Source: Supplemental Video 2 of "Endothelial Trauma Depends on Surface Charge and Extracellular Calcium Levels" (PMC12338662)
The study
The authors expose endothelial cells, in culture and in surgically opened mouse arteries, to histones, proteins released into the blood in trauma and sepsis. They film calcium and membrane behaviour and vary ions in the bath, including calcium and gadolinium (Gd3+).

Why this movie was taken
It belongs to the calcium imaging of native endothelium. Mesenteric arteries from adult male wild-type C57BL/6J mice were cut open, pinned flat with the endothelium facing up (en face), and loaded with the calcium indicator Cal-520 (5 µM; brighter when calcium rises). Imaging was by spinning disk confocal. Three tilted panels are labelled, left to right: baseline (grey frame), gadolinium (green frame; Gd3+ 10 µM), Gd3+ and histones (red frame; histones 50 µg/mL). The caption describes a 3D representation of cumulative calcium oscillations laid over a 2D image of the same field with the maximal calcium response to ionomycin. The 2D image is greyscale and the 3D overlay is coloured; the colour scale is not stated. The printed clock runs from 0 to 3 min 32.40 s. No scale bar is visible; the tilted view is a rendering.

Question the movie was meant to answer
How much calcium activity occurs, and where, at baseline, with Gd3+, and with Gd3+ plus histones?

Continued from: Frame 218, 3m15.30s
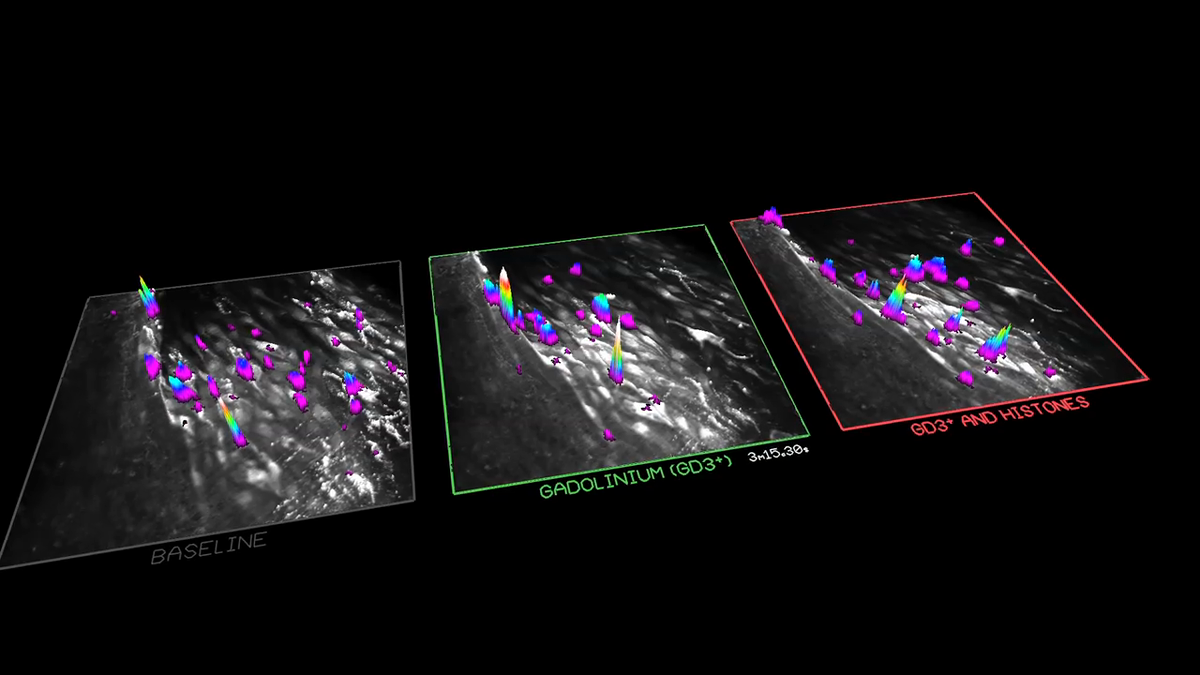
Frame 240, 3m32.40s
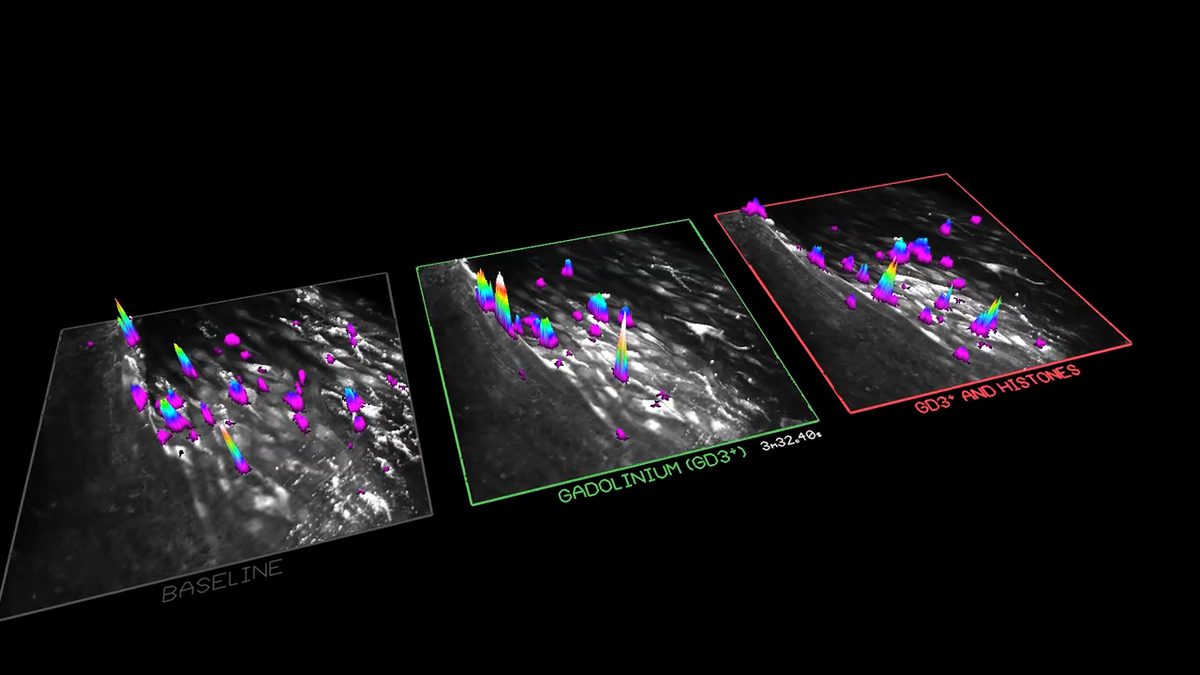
Endothelial cells at baseline and in Gd3+ alone fire vigorously as the recording ends, while under Gd3+ plus histones little changes beyond a further gain in the large bright-band cluster by about 3 min 27 s. In Gd3+ alone, the upper neighbour of the edge cell that surged by 3 min 13 s climbs from about half height to nearly as tall between 3 min 15 s and 3 min 20 s. IP3 or calcium crossing gap junctions could have triggered it, but it also rose at 2 min 44 s without a clear edge-cell surge, so independent firing remains possible. A cell in the group beside the edge gains by 3 min 21 s, a dim outer cell by 3 min 29 s and another outer cell as the clock stops.

At baseline, a previously weak site among dim cells builds from about 3 min 15 s to 3 min 25 s, then holds. A cluster near the edge gains by 3 min 29 s, and a new site appears by 3 min 31 s.

The final maps show scattered, repeated firing in all three conditions, probably store release. With histones, activity covers about one and a half times the area seen in Gd3+ alone, but summed signal is only slightly higher and the area is close to baseline. Gd3+ may be blocking a histone-opened entry route while sparing spontaneous release, but testing that requires a histone-only map.

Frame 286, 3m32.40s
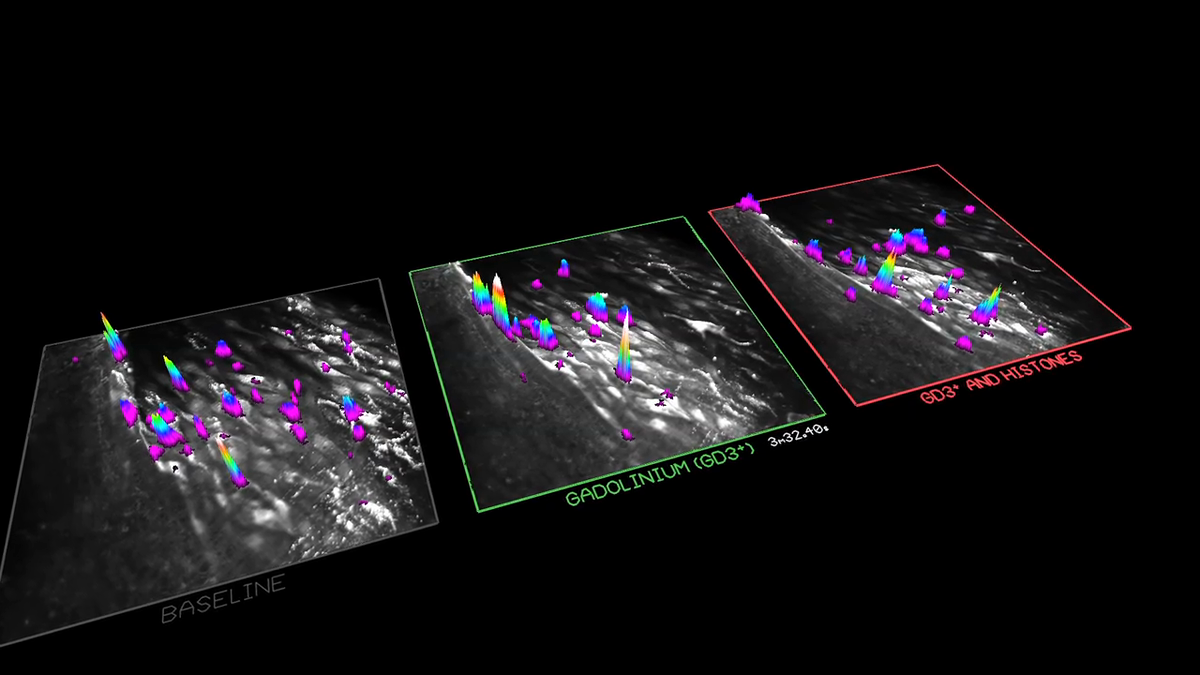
The endothelial cells show no further calcium firing: the clock has stopped at 3 min 32 s, and the totals hold as the view turns. The one exception is a small baseline site among the dim cells, which gains slightly and then holds. With the clock stopped, this is probably the last recorded event being added, and not new activity.

The final totals show that a minority of cells supply most of the signal in every condition, mainly along the tissue edge and in the bright band, while many ionomycin-responsive cells never fire. Baseline activity is the most widely scattered; in Gd3+ alone, three sites dominate. Cells given histones with Gd3+ show many modest sites and only two tall ones. They cover about one and a half times the area active in Gd3+ alone, with similar summed signal, so any histone effect here is a modest recruitment of weakly firing cells and not a surge. That would fit Gd3+ blocking most histone-evoked entry while sparing spontaneous, probably IP3-driven, release, but chance over a few minutes could also produce it, and a steady rise could escape an oscillation count.

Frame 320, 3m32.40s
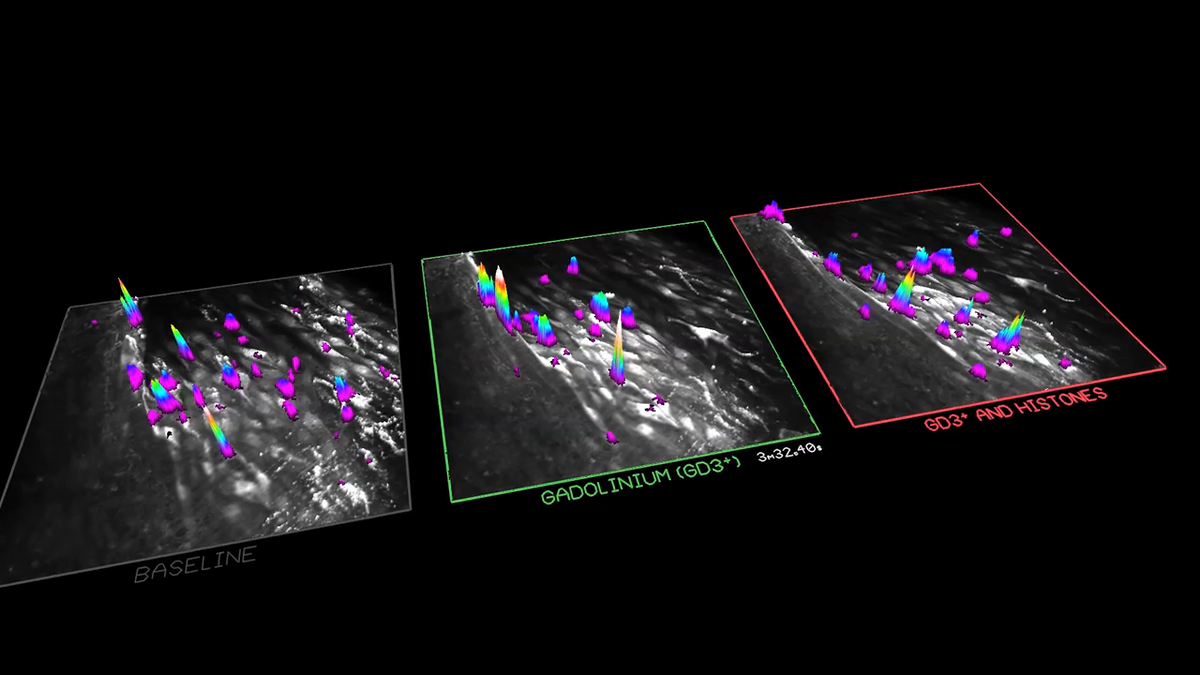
The endothelial cells add no calcium events here: the clock stays at 3 min 32 s and every site keeps its tally in all three conditions, so small differences in apparent height come from the turning view. These totals say nothing about whether the cells kept firing after recording ended.

The held maps still show activity confined to a minority of cells, with ionomycin-responsive neighbours silent beside them. Because those neighbours hold dye and can report calcium, their silence probably reflects lower excitability, for example fewer or less sensitive IP3 receptors, or simply a recording too short to catch them. Cells given histones with Gd3+ keep this same patchy pattern, with more small sites than in Gd3+ alone but similar summed signal. That remains compatible with Gd3+ blocking most histone-evoked entry, though without a histone-only map this stays a guess.

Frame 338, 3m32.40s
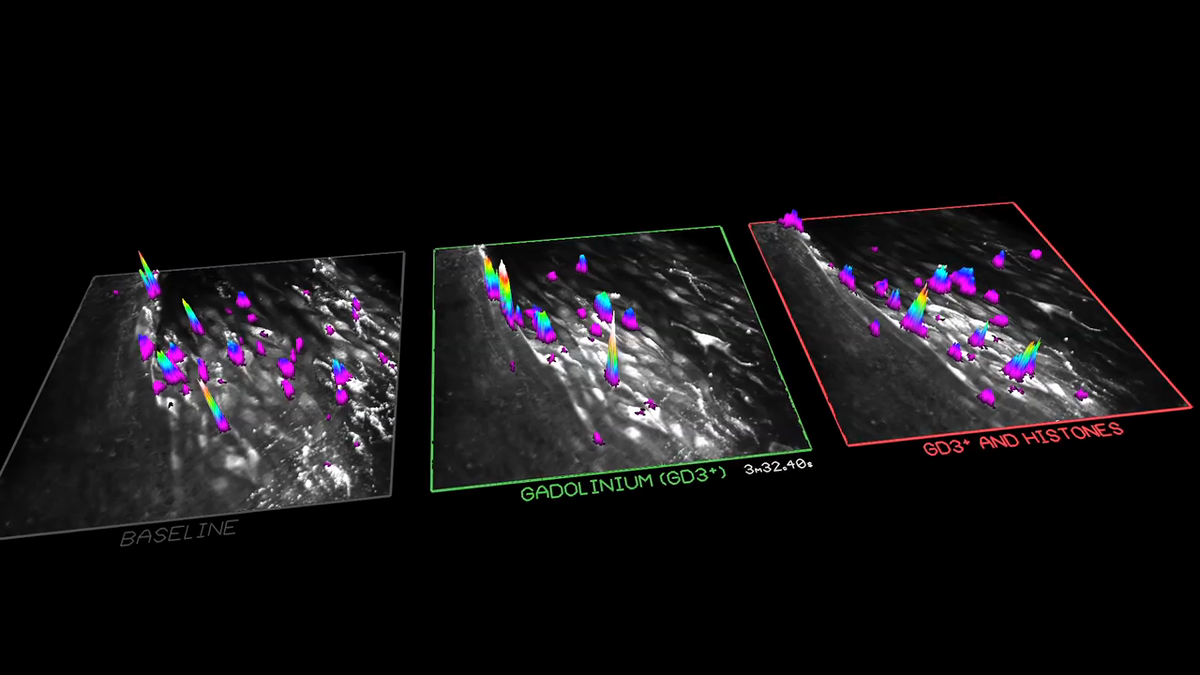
The endothelial cells register no further calcium events: the clock stays at 3 min 32 s and every site keeps its tally while the view turns.

The held totals show that largely the same cells fired in the two Gd3+ recordings, although the leaders changed. Of 13 active areas in Gd3+ alone, 11 were also active with histones, against about four expected by chance, and this holds among cells of similar ionomycin brightness. The tallest bright-band cell in Gd3+ alone is also the tallest in that band at baseline, and with histones it fires only moderately. Two neighbouring cells toward the upper tissue edge lead in Gd3+ alone, whereas with histones that stretch holds only low sites and the tall ones lie farther down the edge and in the bright band.

Being excitable therefore looks like a lasting property of particular cells over these recordings, which fits other work on intact arteries where sensitive cells cluster and responses repeat in a similar pattern (PMC4836367). How strongly each one fires varies more, perhaps through irregular store release and refilling, histones, focus or dye loss.

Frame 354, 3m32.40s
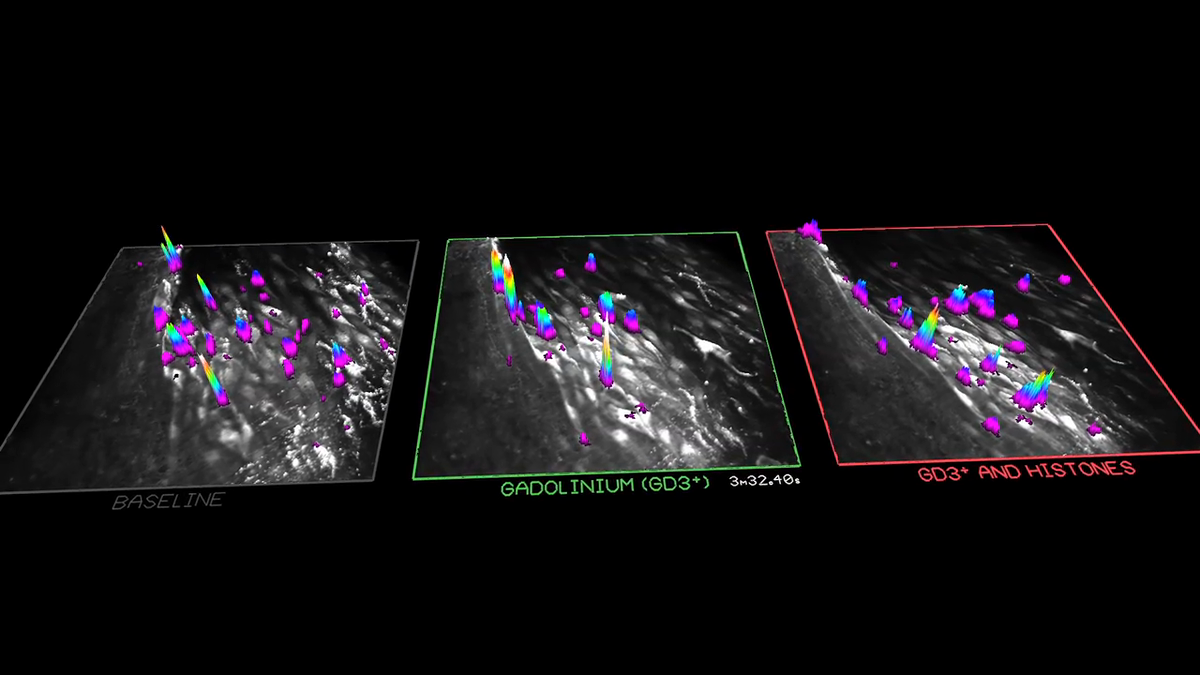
The endothelial cells add no calcium events: the clock remains at 3 min 32 s, and every site keeps its tally in all three conditions while the view turns. The held totals therefore add nothing about timing or about a delayed histone effect.

They do show that the branched cell with long processes, bright with ionomycin in all three maps, carries accumulated calcium events at baseline but none in either Gd3+ map. It was therefore able to fire, and its shape suggests a different cell type, perhaps a perivascular or immune cell. Its silence with Gd3+ would fit firing that depends on a Gd3+-sensitive entry channel, unlike the endothelial cells that kept firing, but one cell could also have fallen silent by chance, through a change in focus or with time. Its silence with histones present gives no sign that they triggered oscillations in every exposed cell, although Gd3+ could have blocked such a response and a steady rise might go uncounted.

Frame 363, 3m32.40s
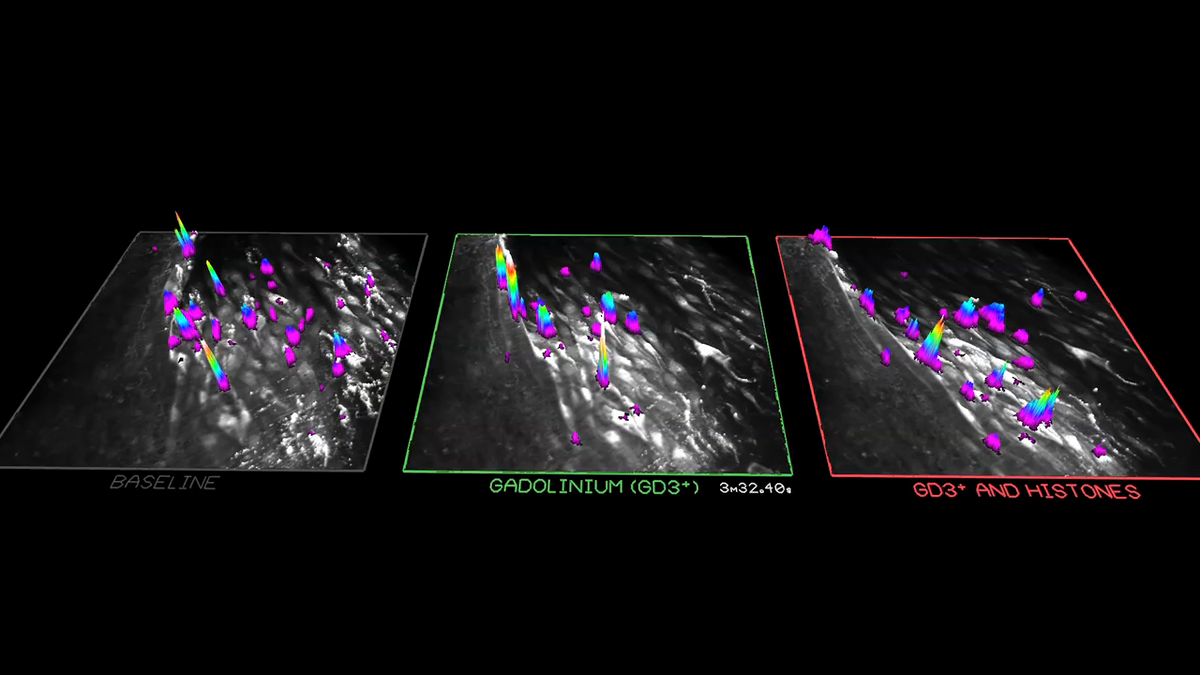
The endothelial cells add no calcium events: the clock stays at 3 min 32 s and every site holds its tally in all three conditions as the view turns, so nothing is added about timing or a delayed histone effect.

The held histone map does show two forms of accumulated activity. The large bright-band cluster carries several peaks on one broad base, whereas the tall site beside the edge rises to a single main peak. Several peaks would fit a few separate clusters of IP3 receptors firing repeatedly within one cell, or neighbouring cells each firing on their own; without cell outlines the map cannot tell these apart. Either reading points to discrete release sites and not to a leak along the whole membrane, although local entry through Gd3+-resistant channels could also look like this. Baseline and Gd3+ alone have tall, narrow sites too, so concentrated signal is not specific to histones.

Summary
The endothelial sheet of the opened mesenteric artery fires local, irregular calcium bursts. Such events probably come from IP3-driven store release (PMC6891240) and, in other work, promote vessel relaxation. The maps accumulate signal, so a growing site means new activity and a flat one means none was added. By 18 s, cells with Gd3+ plus histones had about ten sites, baseline only a handful and Gd3+ alone one. That early difference faded: baseline sites grew tall by 51 s, Gd3+-alone cells fired strongly from about 1 min 1 s, and by 1 min 19 s the three maps carried similar signal. With histones, a broad patch formed near 1 min 26 s and re-fired at 2 min 12–18 s; the tall edge site gained again near 2 min 41 s and 2 min 55 s, and the large bright-band cluster kept building to about 3 min 27 s. In Gd3+ alone, two neighbouring edge cells surged by 3 min 13 s and about 3 min 20 s. Recording ended at 3 min 32 s, with many ionomycin-responsive cells silent in every condition.

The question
The movie answers partly. All three maps show the same field, with activity mainly in the bright band and along the tissue edge. Baseline cells finish with widely scattered sites and a few tall ones. Gd3+ alone has fewer sites, three of them dominant. Gd3+ plus histones covers about one and a half times the area active in Gd3+ alone, mostly through modest sites, with similar summed signal and an area close to baseline. So 10 µM Gd3+ does not abolish spontaneous firing, and histones cause no surge in its presence. In the authors' companion recording of histones without Gd3+, in another field, activity spread over much of the sheet within about 40 s and ended several times larger in area than its baseline. The contrast supports Gd3+ blocking most of the histone response, but the two movies use different tissue, and one field, an unstated scale and possibly uncounted steady rises limit the comparison.

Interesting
1. Largely the same cells fire with Gd3+ alone and with histones added: 11 of 13 active areas recur, against about four by chance. Their ranking changes, and the tallest bright-band cell at baseline and in Gd3+ alone is only moderate with histones. Excitable cells may be fixed while their output drifts. Confidence is high for the overlap, low for the cause. Repeated untreated recordings, then IP3 receptor or TRPV4 blockers, would test this.

2. In Gd3+ alone, an edge cell and its neighbour surged within about 8 s, and the neighbour had first fired about 10 s after an earlier surge. Gap-junction coupling or ATP released by cutting could explain this, but the neighbour also rose at 2 min 44 s without a clear surge in the edge cell, so chance remains possible. Confidence is low. Apyrase, gap-junction blockers and fields far from an edge would help.

3. The branched cell with long processes fires repeatedly at baseline but not in either Gd3+ map. Its calcium events may need Gd3+-sensitive entry, unlike the endothelium's. Confidence is high for the pattern and low for the cause, because it is one cell. Identifying its type with a marker, then washing Gd3+ out, would test this.

